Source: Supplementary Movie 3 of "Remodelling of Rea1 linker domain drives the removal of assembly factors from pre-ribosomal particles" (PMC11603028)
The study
The authors study Rea1 (Midasin), a very large yeast AAA+ ATPase that acts on precursors of the large ribosomal subunit. They use electron microscopy, crosslinking, yeast genetics and in-vitro assays to examine its long linker domain.

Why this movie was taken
It is one of three example movies (3-5) from a cell-free microtubule gliding assay, used to test whether the Rea1 linker can exert mechanical force. A modified S. cerevisiae Rea1 (AAA2 helix 2 insert, most of the D/E-rich region and MIDAS domain removed) carries GFP in AAA5, anchoring it to anti-GFP on the glass, and a dynein microtubule binding domain attached to linker top2. Taxol-stabilised porcine microtubules containing TMR-labelled tubulin are added and imaged by TIRF; the bright rods in this single greyscale panel are microtubules, and Rea1 is not visible. The condition is not labelled; from the text it is taken to be 3 mM Mg-ATP. The stated frame interval for the assay is 15 s; no clock or scale bar is visible.

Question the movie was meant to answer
How do individual microtubules on the Rea1-coated surface behave over time?

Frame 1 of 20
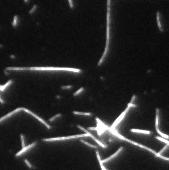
Rea1 is an ATP-driven machine that, in yeast, strips assembly factors such as Rsa4 and Ytm1 from large-subunit precursors. Its six AAA+ domains form a ring, and a long linker rises from it, normally ending in the D/E-rich region and MIDAS domain. Here most of that cargo-handling end is gone, as is the AAA2 helix 2 insert, which earlier work links to autoinhibition. GFP in AAA5 holds the ring to the glass, while a dynein microtubule binding domain on linker top2 grips the filaments. If the linker swings relative to the ring during ATP turnover, many anchored molecules together could push a microtubule along; if it only flops passively, filaments should stay bound or jiggle.

At the start, microtubules of very different lengths already lie within the thin TIRF layer, consistent with capture by the unseen Rea1. Several are isolated, so their ends can serve as position references. Others cross or gather in a very bright cluster, probably several filaments bundled together, where movement would be harder to interpret. Taxol microtubules are stiff, so the sharply bent ones are probably held at multiple points, but landing, flow or earlier pushing could all have bent them. One frame cannot show whether any filament is gliding.

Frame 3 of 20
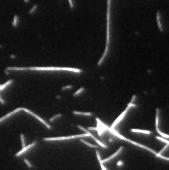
Over these two intervals, nominally 30 s, the microtubules stay captured, and the surface produces no clear long-range gliding. The long bent filament and the sharply kinked ones keep their ends and bends in place, so whatever holds them, probably many Rea1 contacts, does not let go or carry them far.

The looser filaments do move a little. The dimmer of two neighbouring short rods tilts by roughly 10° in the next frame and then relaxes partway back, as if pivoting on one or a few attachments. The faint filament beside the crossing curves further as its free end shifts. The free end of the long crossing microtubule shifts sideways but makes no net advance along its own axis, while neighbouring filaments stay put, which argues against uniform stage drift. Linker strokes could nudge an end like this, but so could thermal motion of weakly held ends; only continued movement in one direction along a filament's axis would favour force.

A compact bright body also appears in the last frame, probably a tubulin aggregate or a filament seen end-on.

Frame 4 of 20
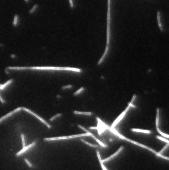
The anchored Rea1 layer keeps holding its microtubules without visibly transporting them over this interval, nominally 15 s. The long bent, kinked and isolated short filaments keep their lengths, angles and spacing; the slight displacement they share is stage drift, not gliding. The exception is the small filament lying across the branch above the bright cluster: its free tip swings to a steeper angle while its crossing point stays fixed, probably a pivot on a single hold. The crossing microtubule's free end and the hooked filament show no clear advance along their axes relative to their neighbours. That weakens the case for steady force so far, but rare or slow linker-driven steps could still be missed, and opposing pulls from randomly oriented molecules could cancel out.

The compact bright body is gone after one frame, so it was a brief visitor, probably a tubulin aggregate or an end-on filament that touched the surface without being firmly captured. A faint haze around the small T-shaped crossing is probably other labelled material diffusing just above the glass. Unbound material therefore comes and goes while the captured microtubules stay put.

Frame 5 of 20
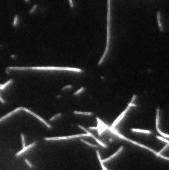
The Rea1 layer still holds the microtubules without carrying them along: over this interval, nominally 15 s, the long bent filaments, the kinked one and the isolated short rods keep their lengths and positions. What moves is a few loosely held ends. The short filament crossing the branch above the bright cluster swings back to a flatter angle while staying at its crossing point, undoing its earlier swing, and the free end of the long crossing microtubule shifts slightly sideways, with no clear advance along its own axis.

In the T-shaped crossing, the outer end of the longer arm tapers off where its base is bright, and it has done so since the start. It dims a little here, by about a fifth partway along, partly because the overlying haze moves off. That end probably sits slightly higher in the thin TIRF layer and bobs, rather than shortening, since taxol suppresses disassembly.

Pivoting and flexing like this fit thermal motion around sparse attachments, and the reversed swing fits it better than a directed pull. Linker strokes could also nudge a free end, so these small shifts do not settle it. The haze has thinned over the T-shaped crossing but lingers toward the edge of the field, as expected for unbound material drifting past.

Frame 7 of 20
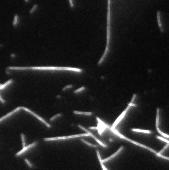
The Rea1 surface keeps a stable hold on most microtubules through this interval, nominally 30 s, but some filaments show small individual movements. The brighter short isolated rod near the middle of the field keeps its length and swings about 10° flatter, mostly in the second half, while its dimmer neighbour turns only about half as much. Its centre moves almost entirely sideways, so this again suggests pivoting on one or a few attachments rather than gliding.

The long crossing microtubule's free end shifts slightly sideways without a clear advance along its own axis, and the nearby kinked filament's end draws back a little. Nearby short rods do not share these shifts, so simple stage drift is unlikely. Nothing here looks like sustained pushing: an end that only moves sideways is flexing, and the kinked filament's small withdrawal could be a linker pull, thermal sliding or a change in the tip's height within the TIRF layer.

Unbound material is still passing. A compact speck with a halo appears beside the long bent filament for a single frame and is gone in the next, leaving a faint haze, so it came near the surface without being captured. The T-shaped crossing's arm keeps its soft tip, consistent with an end held slightly off the glass.

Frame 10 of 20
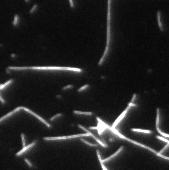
The Rea1 surface now lets one short microtubule travel along its own axis, the clearest gliding-like movement so far. The brighter of the two neighbouring short rods in the open area above the bundle advances at both ends by nearly two fifths of its length over nominally 45 s. It keeps its length and tilts only slightly, so pivoting alone, which was enough to explain its motion until now, cannot explain this. Most of the advance comes in the first interval, less in the second, and almost none in the third. Its dimmer neighbour flexes but stays put, ruling out stage drift.

Linker strokes from a few favourably oriented Rea1 molecules could push it this way, and a short filament probably meets fewer opposing attachments. Diffusive sliding through weak contacts remains possible, because axial motion alone does not prove force.

The long and kinked microtubules remain held. The crossing filament's free end again shifts slightly sideways without a clear advance along its axis, so the surface is not steadily pushing every filament it holds.

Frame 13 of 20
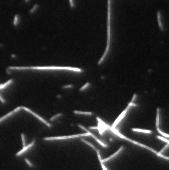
The Rea1 surface lets one strained filament change shape abruptly. The faint microtubule beside the crossing, whose free end curved early on, loses that bend within one nominal 15 s interval; its far end swings down to meet the upper end of the branched filament below and stays there for the rest of this stretch. Microtubules are stiff, so a curve this tight stores elastic energy. Probably a contact near that end let go, the filament sprang toward straight, and new contacts, perhaps Rea1, caught it. The two ends may touch or merely overlap. A linker stroke could have freed it, but so could spontaneous unbinding.

The short rod that slid earlier keeps moving, more slowly: it creeps away from its dimmer neighbour by roughly a fifth of its length, nearly all in the first two intervals, while tilting about 10° steeper, so it did not simply stop. Its neighbour flexes and ends at a flatter angle without travelling, and the long and kinked filaments stay held. Repeated axial movement makes linker-driven pushing somewhat more plausible, but weakly held sliding still fits.

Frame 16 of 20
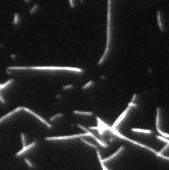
The Rea1 surface keeps moving the same short microtubule, which now advances about a third of its length, keeping its direction along its own axis and away from its dimmer neighbour. It moves in the first two nominal 15 s intervals and pauses in the third, while the neighbour only tilts. Repeated bursts in one direction, separated by pauses, fit intermittent linker-driven pushing better than unbiased diffusion, though one filament cannot exclude chance sliding.

A second short rod, isolated beyond the hooked filament, also starts to creep along its own axis. Both of its ends shift the same way, by about a seventh of its length, while another rod of similar size beside it stays still, so this is not drift.

The long crossing microtubule moves too: its free end draws back toward the bundle, by a distance equal to about a seventh of the first rod's length, to a point inside where it began the movie. With its other end hidden this could be passive sliding or a linker-driven pull.

The faint filament beside the crossing swings its far end off the branched filament in the last interval, leaving a small gap, so that contact was temporary. Probably a weak bond released or the two ends merely overlapped. The remaining long filaments stay held.

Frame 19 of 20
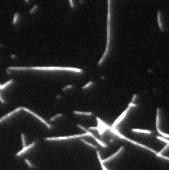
The Rea1 layer holds nearly everything in place over this nominal 45 s, and the short microtubule that had advanced in bursts now stays at essentially the same position and angle. Its last pause has therefore lengthened into a stop. Intermittent pushing could still include a pause this long, for instance if opposing Rea1 molecules or a rigid contact now pin the filament, but a rod that slid by chance and was then caught would look the same.

Its dimmer neighbour stays in place but flattens, then bows, with one end dipping. This reversible flexing fits thermal motion around a few attachments better than directed force. The second short rod, the one beyond the hooked filament that had just crept along its axis, tilts by nearly 10° early in this stretch and keeps its new angle with little further travel, so here it mainly pivots.

A short labelled piece appears above the hooked filament for a single frame and is gone by the next, so it touched or neared the surface without being firmly captured. The faint filament beside the crossing keeps its gap from the branched one, and the crossing microtubule's free end stays drawn back.

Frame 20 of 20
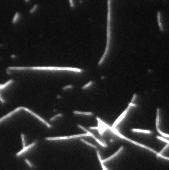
The Rea1 layer ends the movie holding its microtubules almost exactly where they were, and the short rod that had advanced in bursts stays put for another nominal 15 s. Its dimmer neighbour loses much of its bow as the dipped end comes back up, which supports reversible thermal flexing around a few attachments. The second short rod, beyond the hooked filament, moves again: it tilts by a further 10° and both its ends advance by about a tenth of its length in the same direction as before, so it slides as well as pivots.

Over the nominal 4 min 45 s, most filaments were held, loose ends swung, one short microtubule moved along its axis repeatedly in one direction before stopping, and a second crept a shorter distance. That pattern is compatible with weak, intermittent linker strokes from randomly oriented Rea1, where a short filament may meet few opposing contacts. It does not prove force: these filaments could have slid by chance. Deciding would need many filaments, compared with surfaces lacking ATP hydrolysis or carrying a linker that cannot swing.

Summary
Rea1 is an ATP-driven AAA+ machine. Here its ring is anchored to glass and its linker carries a microtubule-binding domain, so a linker swing could push a filament. The unseen Rea1 layer presumably captured the microtubules, and over nominally 4 min 45 s most of them stayed held, including the long bent and kinked ones. Loosely held ends pivoted or flexed. One short microtubule only pivoted until about 1:30, then advanced in bursts along its axis until about 3:30, covering about nine tenths of its own length, and then stopped. A second short rod, beyond the hooked filament and farther from the bundle, crept about a third of its length along its axis, mostly from about 3:15 to 3:45 and again in the last interval, tilting as it went. The long crossing microtubule's free end only wobbled at first, then drew back between 3:00 and 3:45 and stayed there. A faint neighbouring filament bent early, lost its bend between 2:15 and 2:30, and shifted again between 3:30 and 3:45.

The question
The movie answers this partly. It shows the behaviour of individual microtubules: most stay bound, some pivot or flex, and a few short ones move along their axes. The clearest evidence is the short rod, unmoved in frames 1 and 4, displaced in 10, farther along in 16 and stationary in 20, while its dimmer neighbour keeps its place. Drift and pivoting cannot explain this. Repeated same-direction bursts favour intermittent linker-driven pushing, but diffusive sliding remains possible because there are few moving filaments and no ATP-free control here. The movie does not show robust, continuous gliding: in the paper's dynein positive control (Supplementary Movie 7) most filaments leave their starting positions. In a second Rea1 example (Supplementary Movie 4) one rod also glides most of its length, while a fainter filament nearby slides one way and later back. This movie cannot by itself establish that Rea1's linker produces force.

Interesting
Both rods that clearly travelled are short. Long filaments may meet more opposing or rigid Rea1 contacts. I am sure of the first rod's movement, moderately sure of the second's, and unsure of the length effect, since at least three other rods of about the same length stayed in place. Speed could be measured against length at several Rea1 densities, with and without ATP hydrolysis.

The faint filament beside the crossing bends (frames 4 and 10) and later regains nearly its original shape (16 and 20). A contact may have held it under elastic strain and then let go. The shape change is clear, the cause is a guess. Faster imaging with single-molecule Rea1 labelling, in ATP and in non-hydrolysable nucleotide, would show whether release depends on turnover.

The crossing filament's free end withdraws after minutes of only sideways wobble (frames 13 and 16). Rea1 might have pulled it, or the filament may have slid passively. I am fairly sure of the withdrawal, but its other end is hidden in the bundle. Polarity-marked microtubules would show whether movement follows filament polarity.

